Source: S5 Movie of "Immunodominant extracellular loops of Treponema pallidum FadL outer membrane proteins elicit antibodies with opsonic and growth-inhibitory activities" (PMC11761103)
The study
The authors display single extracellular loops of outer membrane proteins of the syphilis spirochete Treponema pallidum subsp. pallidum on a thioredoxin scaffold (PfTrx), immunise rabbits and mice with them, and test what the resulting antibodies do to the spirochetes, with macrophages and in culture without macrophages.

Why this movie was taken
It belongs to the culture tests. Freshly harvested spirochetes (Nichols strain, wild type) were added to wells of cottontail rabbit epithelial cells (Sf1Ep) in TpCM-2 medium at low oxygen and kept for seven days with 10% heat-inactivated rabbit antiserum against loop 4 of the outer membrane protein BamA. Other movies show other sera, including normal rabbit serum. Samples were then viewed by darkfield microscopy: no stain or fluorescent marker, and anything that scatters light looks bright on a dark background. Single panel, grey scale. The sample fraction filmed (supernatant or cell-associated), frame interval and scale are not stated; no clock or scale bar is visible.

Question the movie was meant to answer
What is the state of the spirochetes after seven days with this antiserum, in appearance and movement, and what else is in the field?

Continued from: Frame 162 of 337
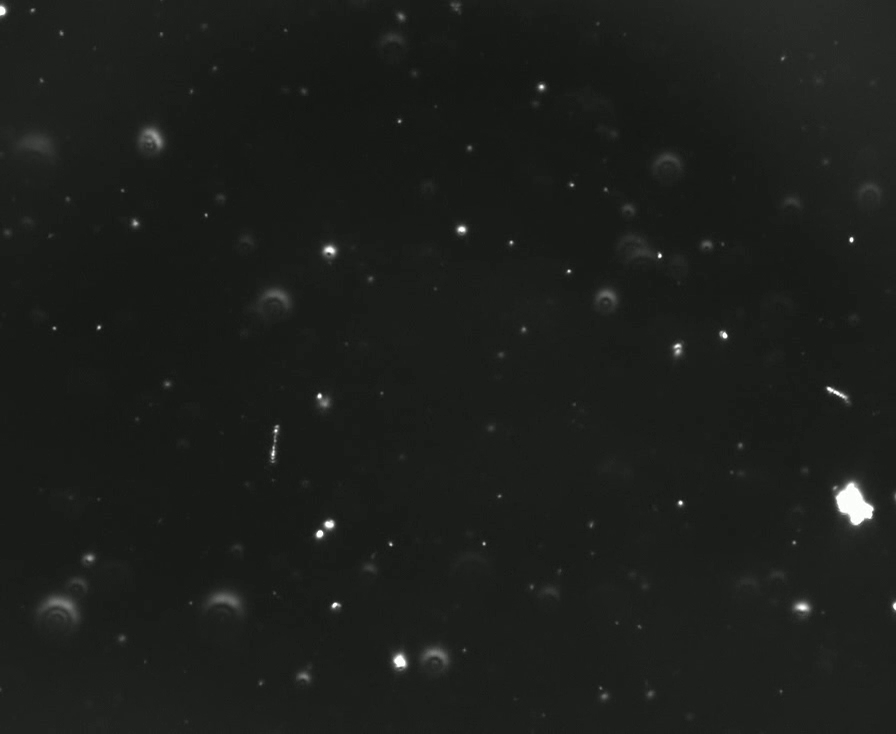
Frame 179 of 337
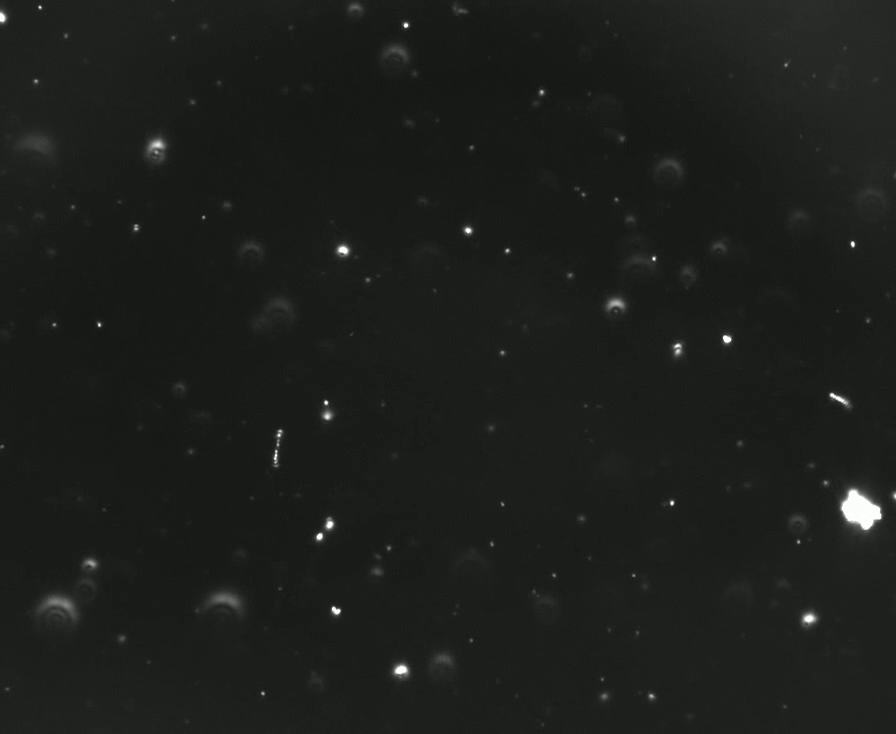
The spirochete beside the clump rocks without swimming: it swings about 10 degrees one way, abruptly back through a larger angle late on, then returns almost to its starting heading. Such quick reversals with no net turn fit Brownian rotation of a stiff helix. A twitch from the flagellar motors could give one such swing, but no bend travels along the body. Its image shortens, one end stays dim and its beads partly merge, probably because the cell tilts through focus.

The far cell also rocks by only several degrees and keeps a straight row of separate beads, so its coiling survives. The clump rotates by roughly 15 degrees, another sign that passive turning is common here, and drifts further than either cell.

The lobed particle between the cells drifts early, then makes little net progress while still jiggling, as a free particle in slow, uneven drift would. Neither cell visibly blebs; viability remains unresolved.

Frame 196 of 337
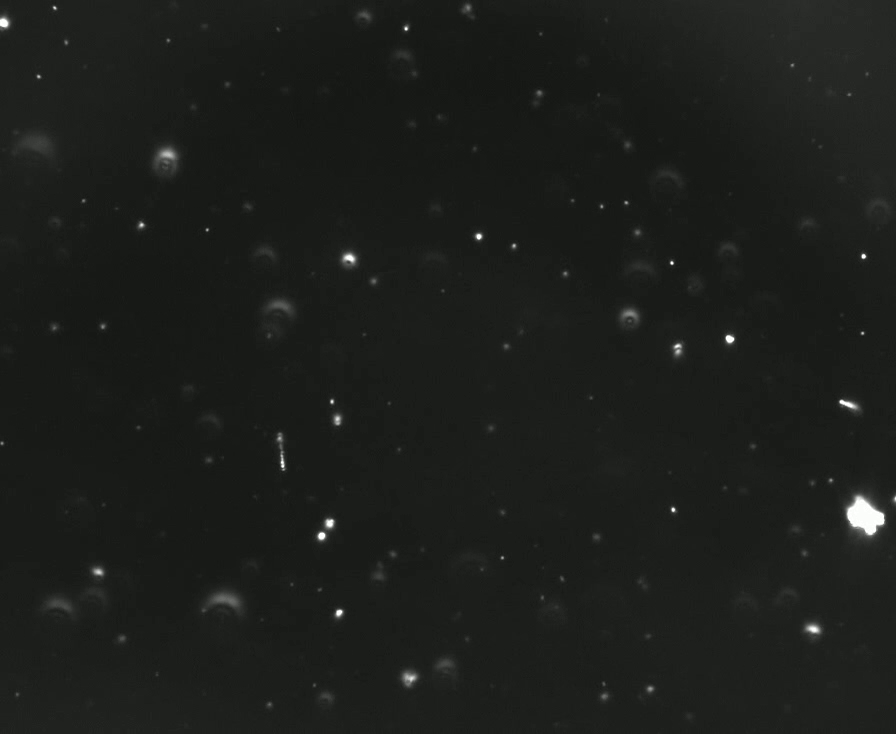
Both spirochetes turn without swimming, and again at separate times. The one beside the clump at first wavers by about 5 degrees and then, over the second half of the interval, turns back unevenly by roughly 15, ending less than 10 degrees from where it began. The far cell turns by a little over 10 degrees in all, partly early and partly at the very end. No bend travels along either body, so Brownian rotation still suffices, with a weak flagellar push possible.

The cell beside the clump travels further than the clump, but several loose particles go as far or further in the same direction, so the extra distance is not evidence of propulsion. Its beads merge into a streak with one sharp, bright end and a diffuse tail, most likely because it tilts through focus; its coils cannot be assessed at this moment. The far cell keeps some beads but dims along its upper part, as a tilted helix would.

The lobed particle makes little net progress but still jiggles and turns, unlike the fixed doublet beside it, so it is probably free. Membrane integrity and viability remain unresolved.

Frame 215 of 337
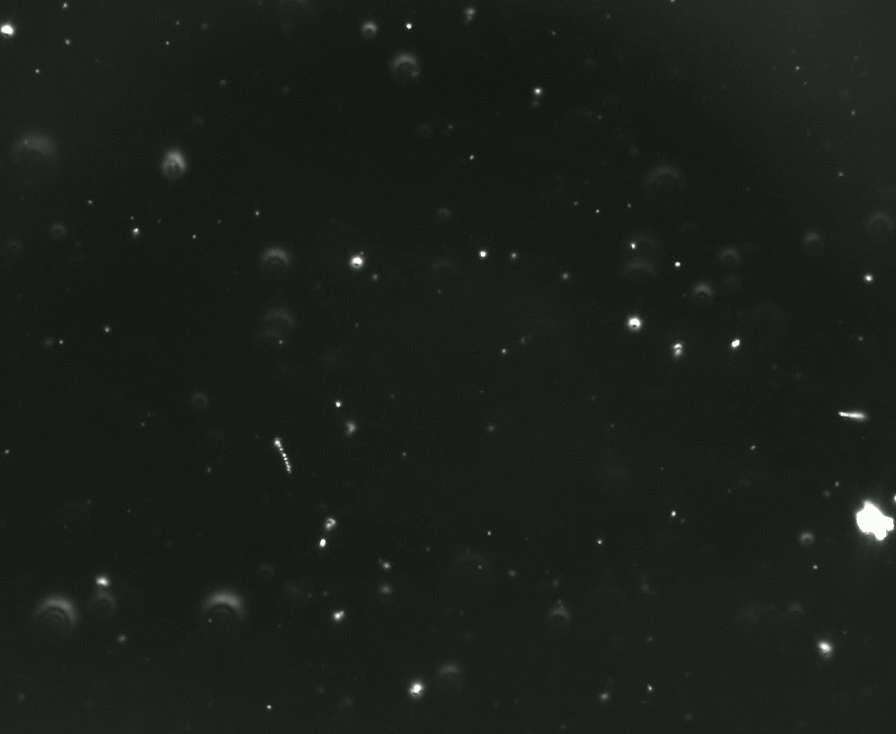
Both spirochetes keep turning without swimming, and the one beside the clump see-saws through the focal plane. Its image shortens to a stubby streak by mid-interval, then lengthens past its starting length as it swings to a shallower angle, roughly 15 degrees in all. A rigid helix tipping steeply and then lying flatter would do this; real shortening is unlikely. It drifts at a steeper angle than the clump, but a bright particle below moves further on a similarly steep course, so uneven flow can explain it. Its beads remain mostly merged.

The far cell turns by about 15-20 degrees, with a small early change and its quickest step late. Distinct beads return along its length with a slight bow, showing that its coils persisted through the previous dimming. No bend travels along either cell, so Brownian rotation suffices, though a flagellar push could add a step.

The lobed particle drifts on with the fluid, as a free body does. Viability and membrane integrity remain unresolved.

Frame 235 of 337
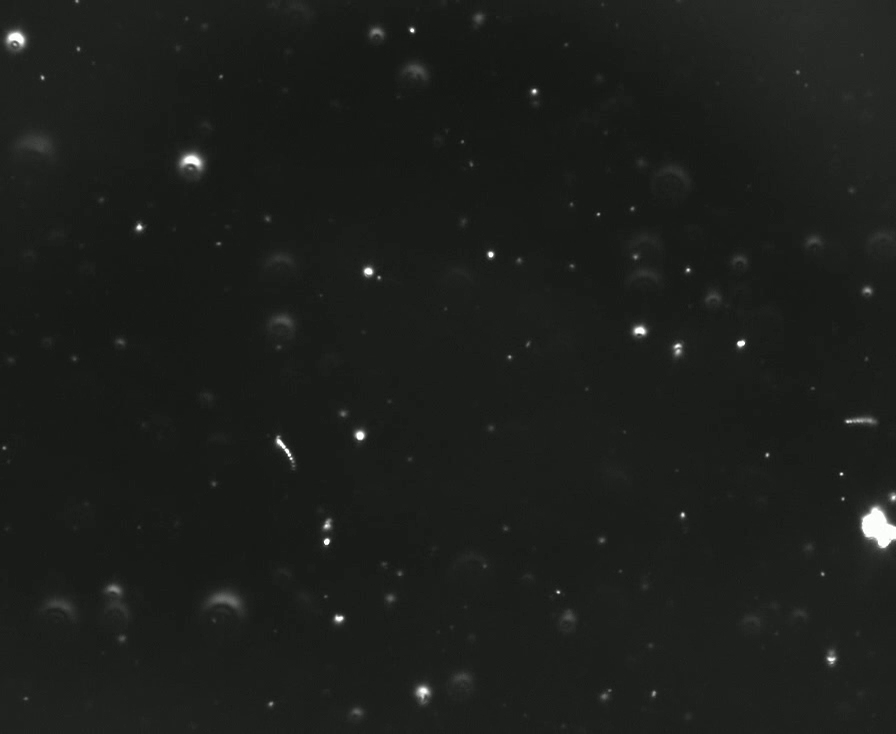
The spirochete beside the clump rolls back towards the focal plane: its image lengthens a little and evenly spaced beads replace the merged streak. Its helix therefore persisted through the blur, as tilting predicted. It turns steadily by roughly 10-15 degrees, eases slightly back at the end, and drifts much as the clump does, without swimming.

The far cell first rocks a few degrees one way, then swings back by a little over 10 degrees, fastest at the end, when it bows and the beads of its upper half merge. Rolling of a fixed curve could do this, as could a weak flex; no bend travels along the body to favour the motors.

Its upper end barely shifts while loose particles beside it drift well past, which revives the possibility of slow flow near the glass or a light hold there. Below it, one bright particle turns in place without net drift, so held debris can pivot similarly, while a second slips past beneath it with the fluid. Viability and membrane integrity remain unresolved.

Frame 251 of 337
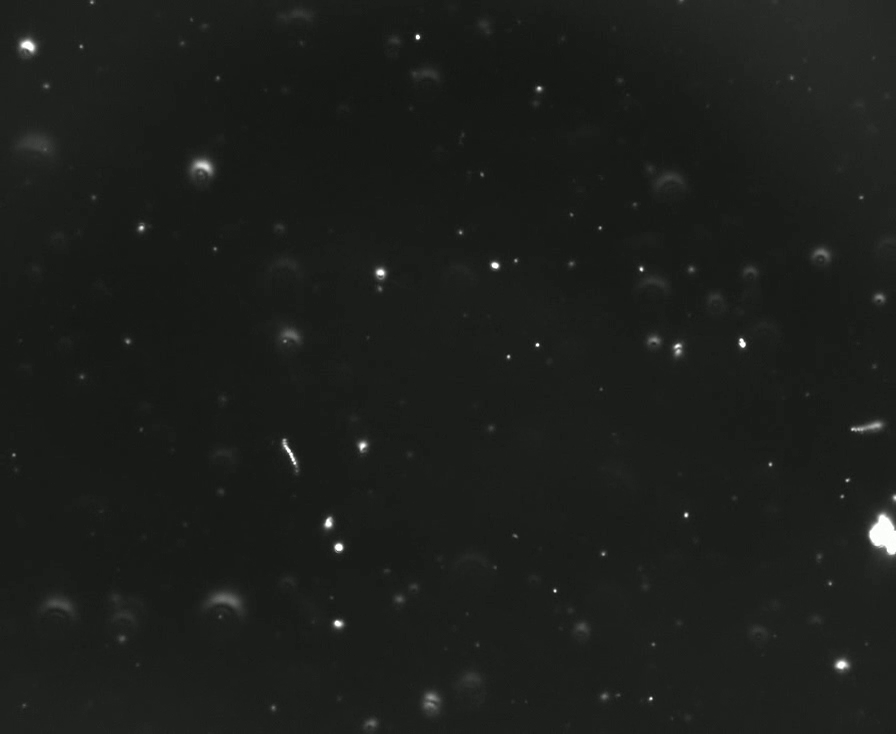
Both spirochetes keep drifting and turning without swimming. The cell beside the clump holds its heading, turns by roughly 10 degrees in one quick mid-interval step, then eases slightly back and stays there. One isolated step with no travelling bend fits Brownian rotation, though a brief flagellar push could also produce it. Its beads remain at one end while the other becomes thick and diffuse. The same blurring has reversed before, so tilt out of focus is likelier than membrane swelling.

The far cell turns only about 5 degrees, loses most of its bow and regains distinct beads along its upper half. Its earlier bend was therefore a rolled view or a relaxed flex, not lasting damage. Its upper end now drifts too, which weakens the idea that it was held at the glass.

Of the two particles below this cell, the lower drifts further away while the upper stays put and only changes its facing, as a body held at the glass would. Viability and fine membrane integrity remain unresolved.

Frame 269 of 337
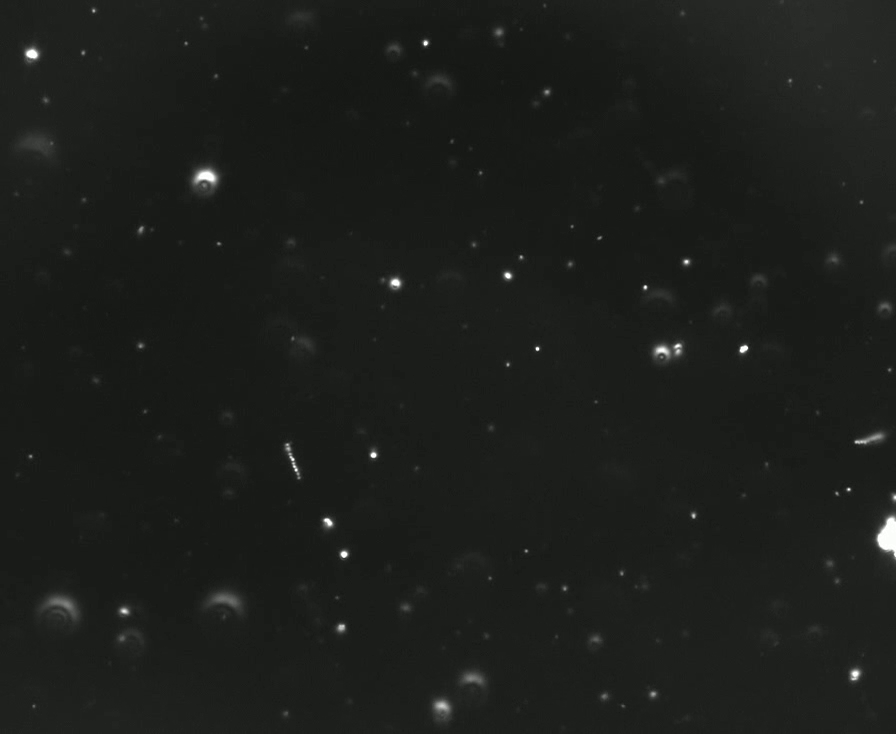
Both spirochetes still fail to swim, but the one beside the clump rocks more often than before. It swings to and fro by roughly 5-10 degrees several times, with its largest swing late on, and ends only a few degrees from its starting heading. Brownian rotation gives such irregular reversals. Weak flagellar twitching is possible too, since the body now looks gently bent between its beaded end and its diffuse end, but no bend is seen to travel. Its course is steeper than the clump's, as is that of a small particle lying between them, so local flow explains it.

The far cell turns a few degrees one way, then about 10 degrees back, and ends nearly straight with distinct, evenly spaced beads. Its cell cylinder and flagella thus probably still hold the helix. It lags behind a nearby loose particle, again suggesting slow flow near the glass. No bleb is evident on either cell; viability and antibody damage to the outer membrane remain unresolved.

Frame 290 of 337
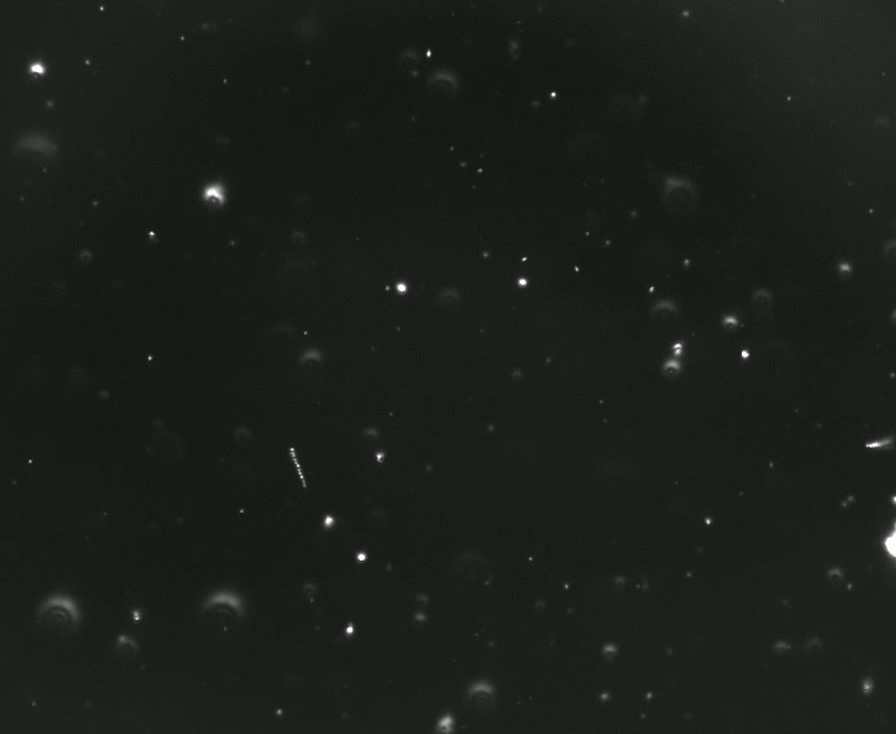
Both spirochetes remain coiled and drift without swimming. The one beside the clump makes a single slow swing: it steepens by roughly 10 degrees early, then turns back over the rest of the interval to about its starting heading. A stiff helix in Brownian rotation can do this; weak flagellar turning is not excluded, but no bend travels along the body. Its gentle bend becomes less obvious, and it still has a sharp end and a diffuse one, as a tilted cell would. A loose particle nearby drifts further, so its displacement needs no propulsion.

The far cell rocks by only about 5 degrees and returns, bowing slightly early on. It ends straighter and a little longer in projection, its fine, even beads distinct throughout, so it probably lies flatter in the focal plane rather than having grown. Its regular helix argues against gross antibody-induced collapse, but viability and fine membrane damage remain unresolved.

The lobed particle near the fixed doublet changes from oblong to round as it drifts a little less far than the cells, again showing passive tumbling here.

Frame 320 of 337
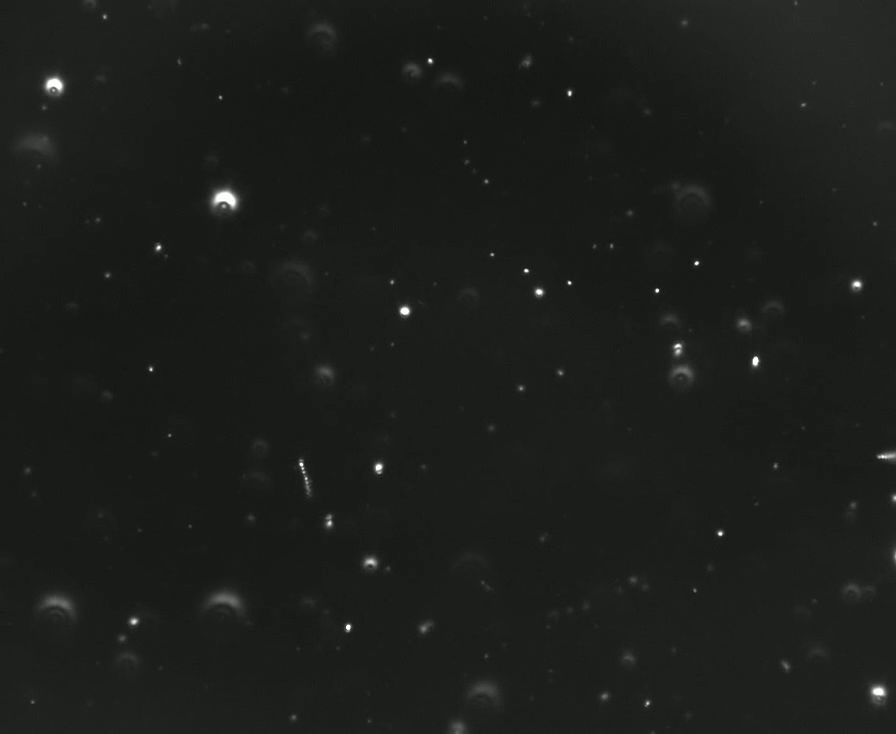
The spirochetes again reorient without swimming, and the common drift is carrying the one beside the clump, along with the clump, out of view. Before leaving, this cell makes one of its larger swings: it turns by roughly 20 degrees or more to mid-interval, passing beyond level, then turns partly back. One such swing with a reversal fits Brownian rotation, though weak flagellar turning is not excluded. Its shorter image at the end is cut off by the field edge and says nothing about its length; some beads remain near its visible end.

The far cell rocks by several degrees and ends steeper by about 5, its lower end dimming as tilt would explain. Its beads remain separate and no bend travels along it. It moves about as far as nearby loose particles, which weakens the slow-flow idea again.

The held particle below it now shows two lobes, so inert-looking debris pivots in place. Coiling persists; viability and outer membrane integrity remain unresolved.

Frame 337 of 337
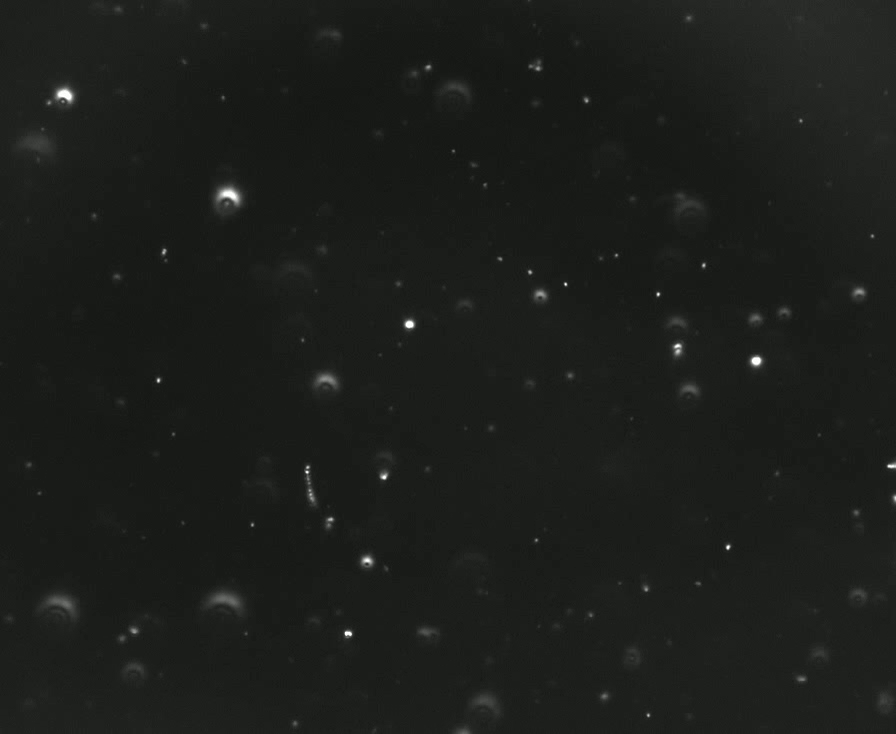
The spirochete still fully in view keeps its helix to the end and never swims. It leans about 5 degrees one way, then swings back by roughly 10 late in the interval, bowing gently as its beads become distinct again along the curve. Rolling of a fixed bend or a weak flex could do this; no bend travels along the body. It drifts about as far as a loose particle beside it, so the fluid can account for its displacement. Only the tip of the other cell remains visible and cannot be assessed.

Across the movie, two coiled spirochetes drift and turn irregularly among abundant particles, with no sustained swimming or clear bleb. The normal-rabbit-serum movie differs: roughly a dozen elongated spirochetes share the field, and many kink and straighten within a few frames. The cells here turn about as much but hold their shape, which fits passive bodies with little or no motor activity. Preserved coils may outlast viability. The low count could reflect inhibited growth, cell loss or the field filmed. In other work, most spirochetes grown with BamA loop 4 antiserum admitted a dye that intact outer membranes exclude (PMC11708019), so membrane damage may lie hidden beneath this intact outline.

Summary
*Treponema pallidum* normally moves by rotating periplasmic flagella against its helical cell cylinder, beneath a fragile outer membrane. BamA folds proteins into that membrane, so antibodies against its exposed loop 4 might disturb membrane assembly or integrity without complement or macrophages. Binding itself is not visible.

Two separate coiled spirochetes are recognisable from frame 1, among abundant particles and one large clump. Both drift the same general way as the clump and loose debris, and neither swims steadily. The far cell turns from nearly horizontal at frame 79 to steep by 147, leans past vertical by 235 and remains steep at 337. The cell beside the clump swings from steep at 79 to nearly level by 235, and only its tip remains at 337. The clump and free debris also rotate, so irregular reversals with no travelling bend fit Brownian rotation plus flow, though weak motor activity is possible. Beads merge at 147 and return by 235, so blurring probably came from tilt or focus.

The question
After seven days, the two visible spirochetes keep their helical form (frames 1, 79, 235; the far cell at 337), with no clear bleb or breakage, and behave like stiff passive helices. The control movies make this meaningful. With normal rabbit serum, or rabbit antisera to Tpp17 or TP0751, about 5-12 elongated bodies, mostly spirochetes, are in view at once, and many kink and straighten within a few frames. Over six frames the bow of tracked bodies changes by about 6-9% of body length there, against about 2% here, while whole-body turning is similar (about 5-7 degrees). That points to little or no motility here, assuming similar frame intervals; slow spinning of a straight cell cannot be excluded. The field also holds roughly 85-105 compact bright specks per frame, against about 15-32 in those controls, with out-of-focus rings, tumbling lobed particles, a doublet fixed at the glass and a clump of unknown make-up. Viability and fine membrane damage are not shown. One field cannot give a growth yield, but in other work BamA loop 4 antiserum held spirochete numbers at or below the inoculum, and about 96% of cells took up a dye that intact outer membranes exclude (PMC11708019).

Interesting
First, coiling persists without visible bending. Antibody might stop flagellar rotation or its energy supply while sparing the helix, or the cells may be dead but structurally preserved. BamA loop 4 antibody could block insertion of new outer membrane proteins, as a comparable antibody does in *E. coli* (discussed in PMC11708019), and a leaky membrane could then cost the cell its motor power. Confidence is high in the appearance and moderate in lost motility, but low in the cause. In the mouse BamA loop 4 antiserum movie, at 5%, many cells still bend, so dose or serum potency may matter. Membrane-potential dyes, high-speed filming in methylcellulose and regrowth without antibody would separate the possibilities.

Second, the immune-rabbit-serum movie seems to show this same preparation. Eleven of twelve fixed marks coincide after a single shift of the field, and it too holds two rigid spirochetes and a clump, placed upstream along the same drift. Confidence is high that the glass is the same and moderate that the cells are. The two movies should therefore not be counted as independent results, and the pixels cannot say which serum was present; the original acquisition records would settle it. If the cells are the same, the left one turned clockwise by about 70 degrees there and anticlockwise here, which argues against a steady flagellar torque.

Third, the excess specks might include fragments of broken spirochetes or shed outer membrane: disrupted spirochetes have been noted in supernatants of cultures with growth-inhibiting antibodies (PMC12808356). Host debris or serum aggregates are equally plausible, so confidence is low. Treponemal and Sf1Ep immunostaining, cryo-electron microscopy and spirochete-free wells with the same serum would identify them.

